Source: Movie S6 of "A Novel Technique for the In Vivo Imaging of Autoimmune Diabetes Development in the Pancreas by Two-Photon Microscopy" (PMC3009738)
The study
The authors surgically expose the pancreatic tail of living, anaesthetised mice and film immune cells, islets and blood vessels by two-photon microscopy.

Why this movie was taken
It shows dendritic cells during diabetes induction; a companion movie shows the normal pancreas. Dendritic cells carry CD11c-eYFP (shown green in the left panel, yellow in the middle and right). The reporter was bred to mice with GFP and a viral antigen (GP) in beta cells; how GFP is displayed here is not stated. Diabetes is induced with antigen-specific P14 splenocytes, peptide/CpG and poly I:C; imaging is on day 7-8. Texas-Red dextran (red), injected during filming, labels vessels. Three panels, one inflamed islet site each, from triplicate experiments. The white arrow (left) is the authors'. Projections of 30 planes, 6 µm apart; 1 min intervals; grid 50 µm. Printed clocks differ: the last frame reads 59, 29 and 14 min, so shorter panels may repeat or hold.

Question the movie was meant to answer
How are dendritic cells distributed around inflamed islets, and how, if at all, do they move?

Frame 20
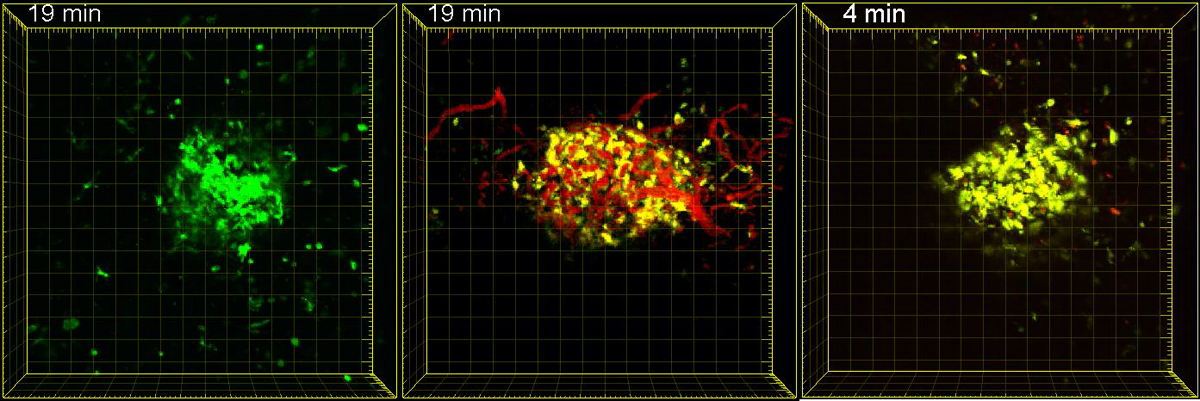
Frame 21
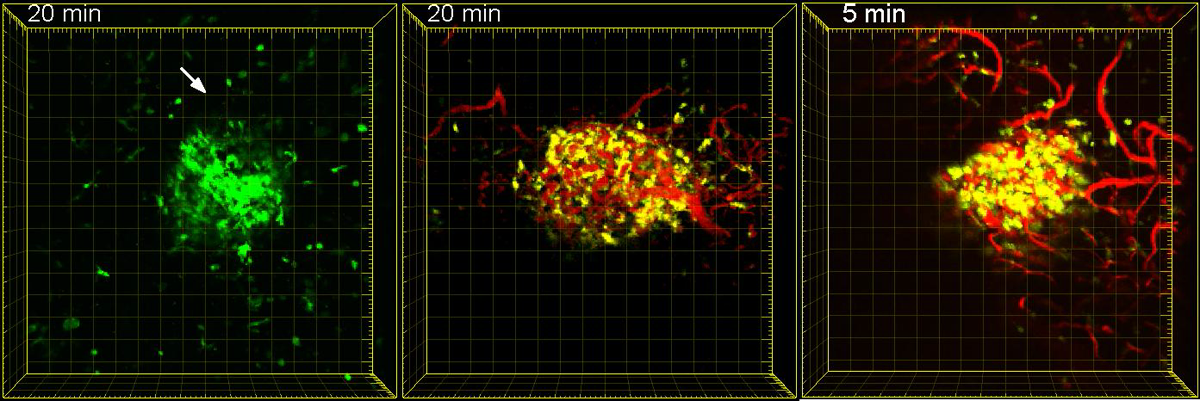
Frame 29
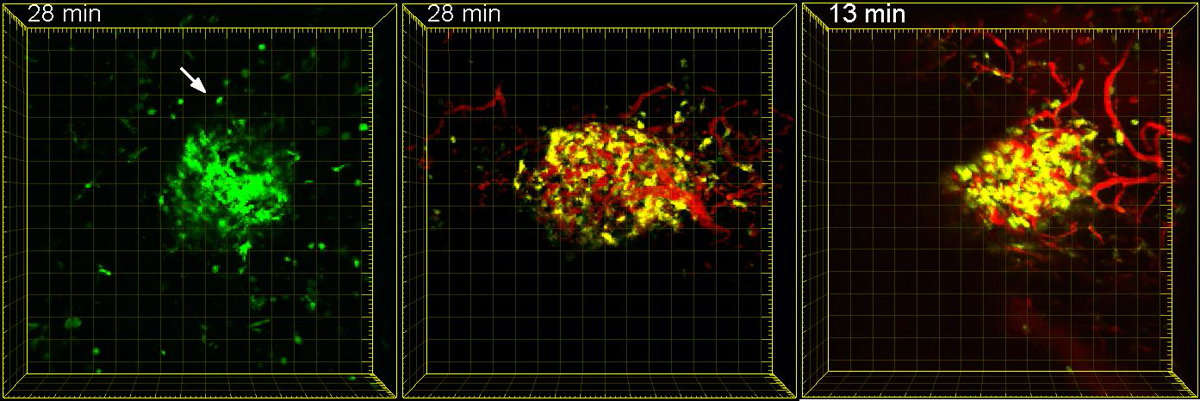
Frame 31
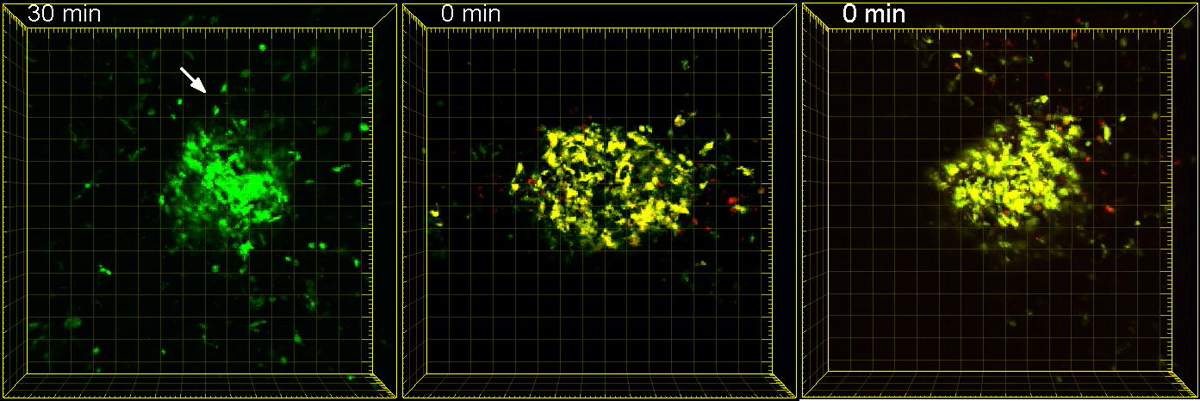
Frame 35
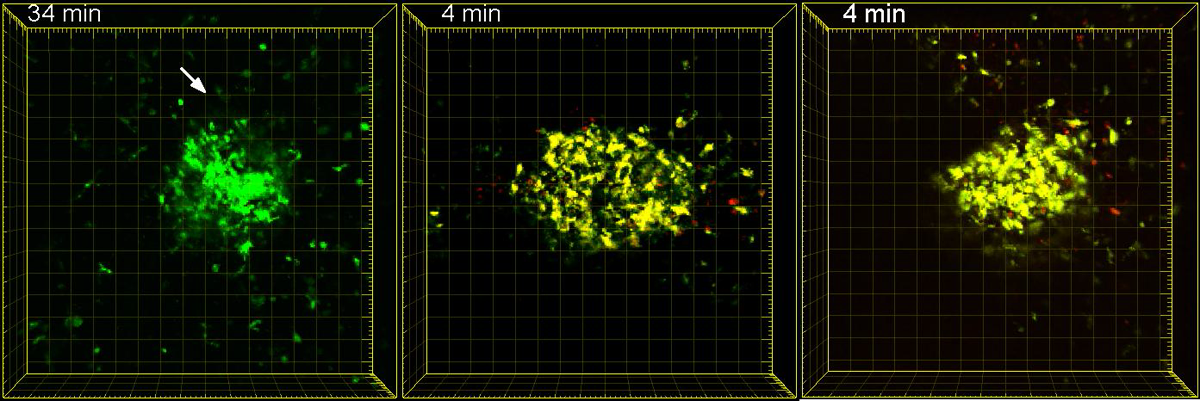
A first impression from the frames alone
Successive CD11c-eYFP cells appear in one small area and follow nearly the same line toward the islet. The first body appears at about 19 min and crawls 90-100 µm to the margin. A second appears behind it by about 28 min. More bodies appear there from about 51 min, and one heads inward along a similar line. Independent random walkers would be unlikely to share both origin and route. Inference: an unlabelled vessel exit, a duct or nerve sheath, or a collagen track may act as a fixed entry path, so recruitment would be local rather than from all sides. The number of cells is small, and the tissue above and below the stack is unseen.

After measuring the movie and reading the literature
Immune cells surface at one spot near islet
Beside one inflamed mouse islet, three labelled immune cell bodies came into view one after another at almost the same spot and set off along the same slanting path, but only one was seen to reach the islet and one appears to have turned back.

The cause of this event cannot be tested here: the panel has no vessel, collagen or nerve label, depth is lost, and it was seen at one islet. The other two panels do not repeat it. What follows is what can be seen.

Most CD11c-eYFP cells outside this islet barely move once tissue drift is removed. One small area above the islet differs. A faint blur is detectable there from about frame 12, sharpens by frame 20 into a round bright body, lingers, then crawls mostly at 8-16 µm/min to the islet margin, about 120 µm away. A second sharpens at the same place by frame 26-27 and a third by frame 53. Three of the four bodies that appear in this area start within about 8 µm of each other in tissue coordinates, whether faint first detections or bright frames only are used. The fourth starts 15-40 µm off, depending on the frame chosen. In simulations, such a tight triple occurred in at most 0.2% of runs, a test chosen after seeing the cluster. In a fixed-rule census of the whole surroundings, 2 of 3 isolated bright appearances fall on this spot, but looser thresholds lose them.

All three bodies that could be followed start along the same route: the second stays within 16 µm of the first cell's path to frame 35, and the last runner within 8 µm from frame 53. The route slants 20-40° from the line to the islet centre, so a simple pull to the centre does not account for it alone.

Only one of three is seen to arrive. The second fades, appears to return almost to its start, loops and rests; its identity through the fade is inferred. The last is still outside when filming ends. The first reader's claim that recruitment is local rather than from all sides is not established.

I favour a fixed exit point plus a pre-existing path, at about 50%. Crawling within an unseen capillary, and the same cells re-entering the volume, are the main rivals. The nearest known result is successive monocyte and neutrophil exit at venule hot spots in muscle (PMC4859536). In the neighbouring panel a motile cell moves away from the islet, and the steady-state movie gives only a weak negative.

The authors mark this place with an arrow and call it gradual recruitment; neither the passages read nor Figure 4 gives the common origin, path or reversal. What is left as new is this single case in CD11c-eYFP cells at an inflamed islet, to be re-examined in the original stacks.

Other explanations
1. Cells crawling inside an unlabelled capillary that is itself the path (about 20%). For: round bodies, single file, reversal. Against: no vessel visible; A blends into the margin. Not testable here. In the middle panel a motile cell passes 4-28 µm from a labelled vessel, then moves away from the islet and arrests: motile cells there are not confined to the dextran-filled lumen.
2. One or two cells dipping in and out of the volume and counted again (about 15%). For: B fades and returns to near the origin; C could be another re-entry. Against: A and B coexist f26-33, B and C f53-54, three bodies at f60; A had merged with the margin before C appeared. At least three bodies are thus needed only if A did not come back out unseen.
3. Projection overlap of cells at different depths (about 10%). For: z is lost; perspective could shift a body up to about 17 px here over the full stack (geometric estimate). Against: clustering and the same smear-then-sharpen at each start.
4. Following a leader's trail rather than anatomy (part of the remaining 5%). B trails A by 6-7 min; C repeats the spot about 25 min later.
5. Division: unlikely, a separate smear precedes each body.
6. Drift, z-shift, splice, display: rejected.
Identity: eYFP+ bodies may be monocyte-derived or other CD11c+ cells; not resolvable.

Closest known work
Nearest: PMC4859536 (opened). Inflammatory monocytes and neutrophils leave cremaster venules successively at hot spots; about 80% of monocytes exit in groups. Same: successive emergence at one point. Differs: labelled vessels, muscle, no shared interstitial route to a target. Left as new: CD11c-eYFP bodies at one inflamed islet, shared oblique first leg, apparent reversal.
PMC6456621 (opened): neutrophil hotspots, at least three cells at one site, early inflammation only; three bodies here, but crossing of a vessel wall is not seen and this is day 7-8.
PMC9672103 (abstract only): mast cells create neutrophil hotspots.
PMC6365440 (opened): T cells arrest and exit in islet vessels near perivascular CD11c+ cells; entry of CD11c+ cells not in passages read.
PMC4983548 (review, opened): cytotoxic T cells exit postcapillary venules and random-walk in pancreas; contrasts with a shared track.
PMC5778106 (opened): T cells drive CD11c+ recruitment by day 8; no route in passages read.
PMC11228247 (opened): insulitis often on one side of an islet; static sections.

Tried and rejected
Whole-field phase correlation gave inconsistent drift; landmarks used instead. Automatic linking joined different cells, so A-D were traced from listed per-frame detections, with A in f33-35 read by eye. Mover counts in S5 and the right panel were unusable; two S5 alignments stayed imperfect; a third served only for the weak negative. Looser thresholds in the fixed-rule census lost A and C, because the faint smear counts as a prior body: 0 events at threshold 30, 1 at 25, at another place (310,80). The census support thus depends on the strict setting. The middle panel's motile cell moved along an arc and away from the islet, against a general inward route. Middle and right panels repeat at 30 and 15 min and were counted once.

